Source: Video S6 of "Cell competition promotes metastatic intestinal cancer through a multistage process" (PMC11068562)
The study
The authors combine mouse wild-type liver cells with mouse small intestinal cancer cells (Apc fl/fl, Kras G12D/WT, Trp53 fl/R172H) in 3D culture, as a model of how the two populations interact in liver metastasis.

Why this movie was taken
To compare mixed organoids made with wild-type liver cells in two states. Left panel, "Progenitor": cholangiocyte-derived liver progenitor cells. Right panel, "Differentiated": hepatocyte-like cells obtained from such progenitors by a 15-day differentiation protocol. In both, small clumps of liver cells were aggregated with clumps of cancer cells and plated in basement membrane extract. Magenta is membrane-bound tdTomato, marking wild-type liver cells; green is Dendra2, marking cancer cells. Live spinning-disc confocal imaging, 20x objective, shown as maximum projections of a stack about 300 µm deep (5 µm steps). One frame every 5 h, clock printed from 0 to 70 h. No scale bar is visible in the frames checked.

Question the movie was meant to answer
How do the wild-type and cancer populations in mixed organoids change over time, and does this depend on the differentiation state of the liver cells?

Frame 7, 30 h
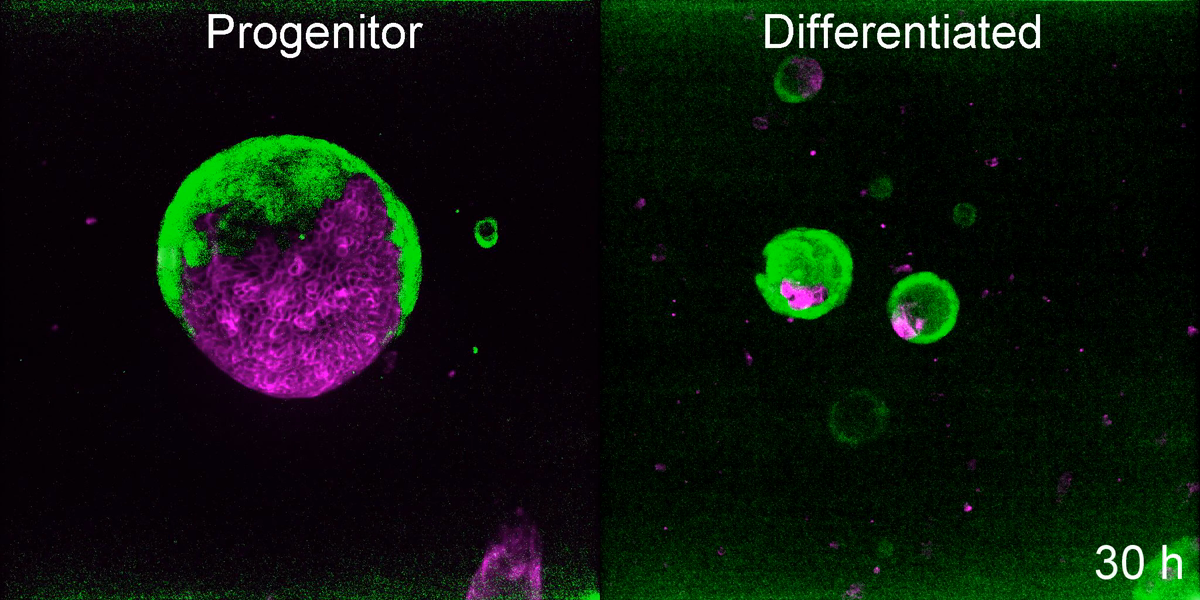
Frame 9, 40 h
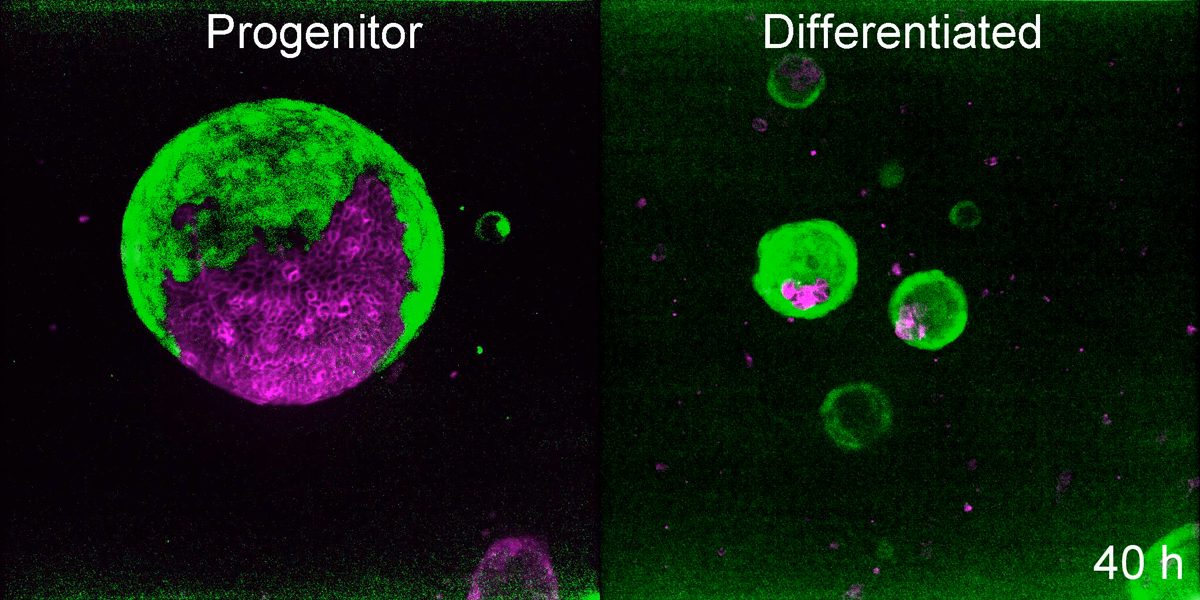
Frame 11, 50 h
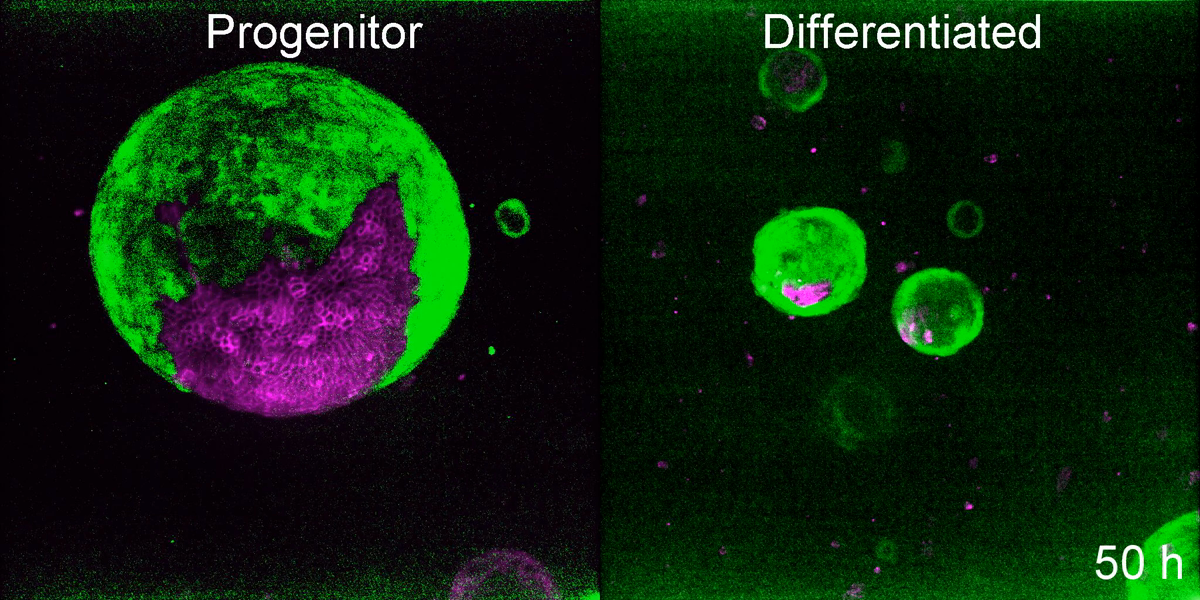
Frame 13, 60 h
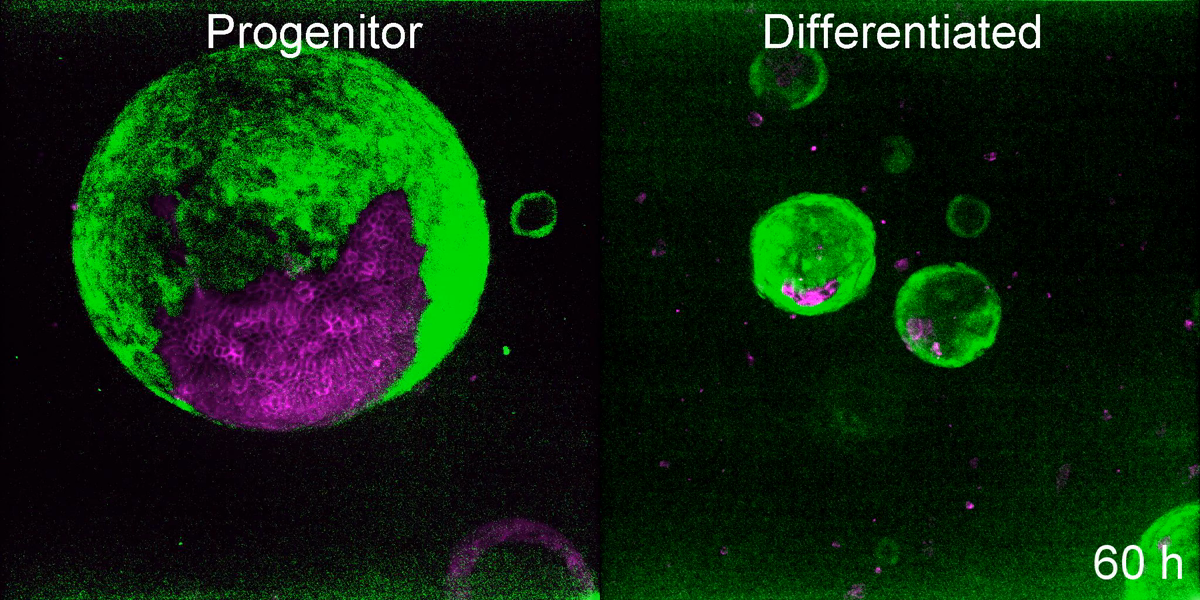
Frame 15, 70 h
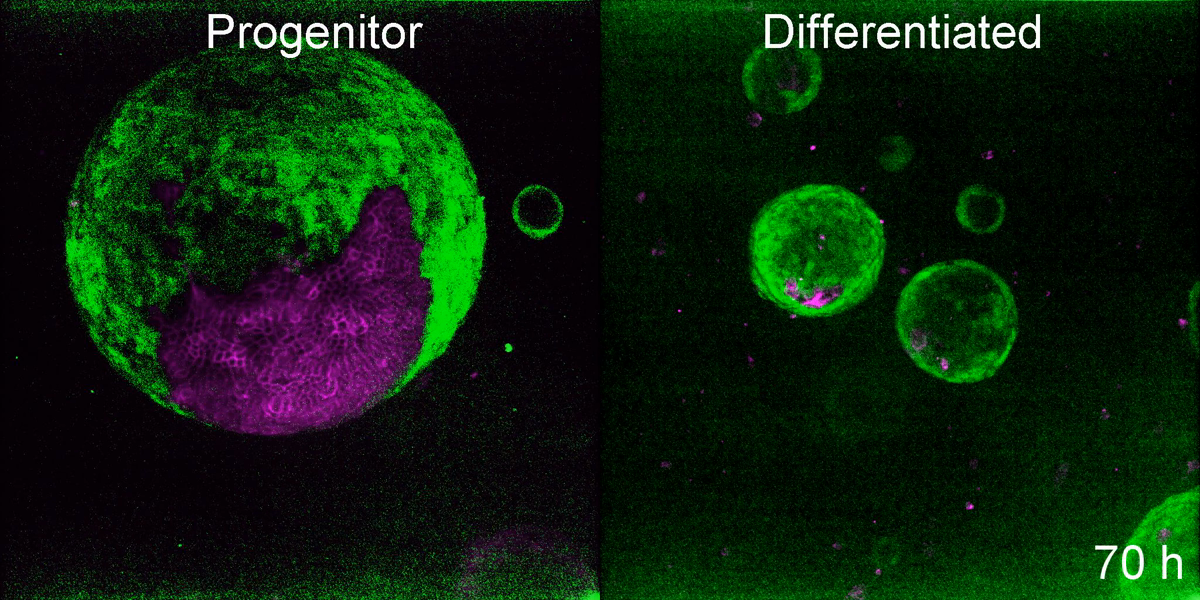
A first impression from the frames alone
Liver mesh turns from crowded to open while its territory grows little, so cells may be lost without any gap. The frames show the finest, most crowded tdTomato outlines at about 30-35 h, then progressively clearer and more open polygons to 70 h, while the liver territory gains only modest area. If the outlines really enlarge more than the territory, cell number must fall even though the mesh never breaks. That would be quiet extrusion or death compensated by stretching of the remaining cells, not the dilution alone that the notes favour. Inference: the sheet could be in turnover with net loss hidden by spreading. Main alternative: at early times two walls overlap in the projection and make the mesh look finer; as the far wall leaves the imaged depth, the near wall looks more open.

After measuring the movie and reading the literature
Liver sheet shows no overall cell loss
A sheet of normal liver cells beside cancer was suspected of secretly losing cells while the rest stretched, but counts of its cell outlines rise overall from about 30 to 70 hours, and only one central patch becomes slightly more open.

Does the normal liver sheet beside the cancer lose cells unnoticed after 30 h, with survivors stretching to cover the loss? The decisive tests, near-wall counts in the raw stack with nuclear and death markers, cannot be run on a projected movie of one organoid. What follows tests only visible outlines.

Evidence for the first reader comes first. In a central patch bounded by four tracked cell clusters, area is unchanged but interiors fall: 0.91 of the early count after matching contrast, below 1 in 6 of 6 settings, and also in most settings of a wider scan. That is about 3-5 cells, and cells there look about 11% larger. A few red specks also appear past the upper front from 45-50 h.

The sheet as a whole behaves differently. Its projected area grows 18%. Counts rise in the 3 other regions after contrast matching, and in 18 of 25 whole-sheet settings against 7 falling, the strictest or coarsest ones. Artificially erasing walls lowers the count as it should. The mesh is therefore not at its finest at 30-35 h and then generally opening.

Depth limits both statements. The organoid is about 300 um wide at 30 h and 464 um at 60 h, against a 300 um stack. An opposite wall may contribute early. Simulated overlap hides up to 19% of interiors, so early counts may be too low and true gains smaller, or the central deficit larger. The same result argues against overlap as the reason the early mesh looked finer.

Other movies: pure progenitors become finer; mixed mmc2 interiors increase to 60 h; mixed mmc4 nuclei increase to 58 h, then fall from 204 to 170 as one arm thins. That fall is confounded by reporter-negative cells and projection.

The paper supports slower growth and compaction, not general loss: mean wild-type number rises to 70 h, with no evidence for extra apoptosis or extrusion in its movies. But its Fig. S1 shows a few mixed organoids that stay flat or fall, so loss in some organoids is possible and already plotted.

Verdict: modest territory growth is seen; opening is seen only weakly, in 1 of 4 regions; sheet-wide hidden loss is not supported. Whether the centre lost, stretched or exported a few cells is untested.

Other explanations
1. Sheet-wide hidden net loss with stretching (about 7%). For: 7 of 25 whole-sheet settings fall; overlap bias. Against: 18 of 25 rise or hold, 3 of 4 regions rise, and the paper saw no increase in apoptosis or extrusion.

2. Local loss confined to the centre or front (about 18%). For: centre counts below 1 in 6 of 6 matched settings; red puncta in the cancer area by the upper front, 2 px at 45 h to 25-36 px at 50-70 h. Against: no extrusion event is seen at 5 h sampling; 3-5 cells is within what flow across polygon edges could give; puncta have no death marker.

3. Far-wall overlap makes the early mesh finer (under 10% as main cause). For: organoid outgrows the stack. Against: in simulation overlap hides interiors and lowers counts, in all 3 offsets tried in the quadrilateral.

4. Contrast loss mimics opening. Partly shown: matching contrast moves the central ratio from 0.85 to 0.91, so it explains some, not all. Mean red falls 107 to 77.

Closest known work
PMC11068562 (opened, nearest): same organoids; slower wild-type expansion, compaction and arrest, no extra extrusion; individual organoids that fall are already plotted in Fig. S1. What is left: only a small central opening in one organoid, unexplained.
PMC8278394 (opened in passages): wild-type intestinal cells are extruded with caspase activation in mixed organoids; same proposed mechanism, different tissue.
PMC8137148 (opened in passages): density-dependent apoptosis and live extrusion of losers in MDCK competition and its model; flat culture.
PMC12571905 (listing only, not opened): crowding-triggered extrusion.

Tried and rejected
Autocorrelation width (5.26 at 30 h, 6.02 at 50 h, 5.20 at 70 h) failed its magnification control, so it carries no weight. Strict threshold h 0.25 suggested 37% coarsening but hardly responded to magnification. My earlier four settings were too few: the 25-setting scan exposed 7 falling settings for the sheet and the central decline. One larger control run returned nothing and was rerun in reduced form. Green outline size after about 50 h is unreliable (mask merged with background). The mmc4 counts are projection undercounts; the mmc2 mask failed at 70 h.

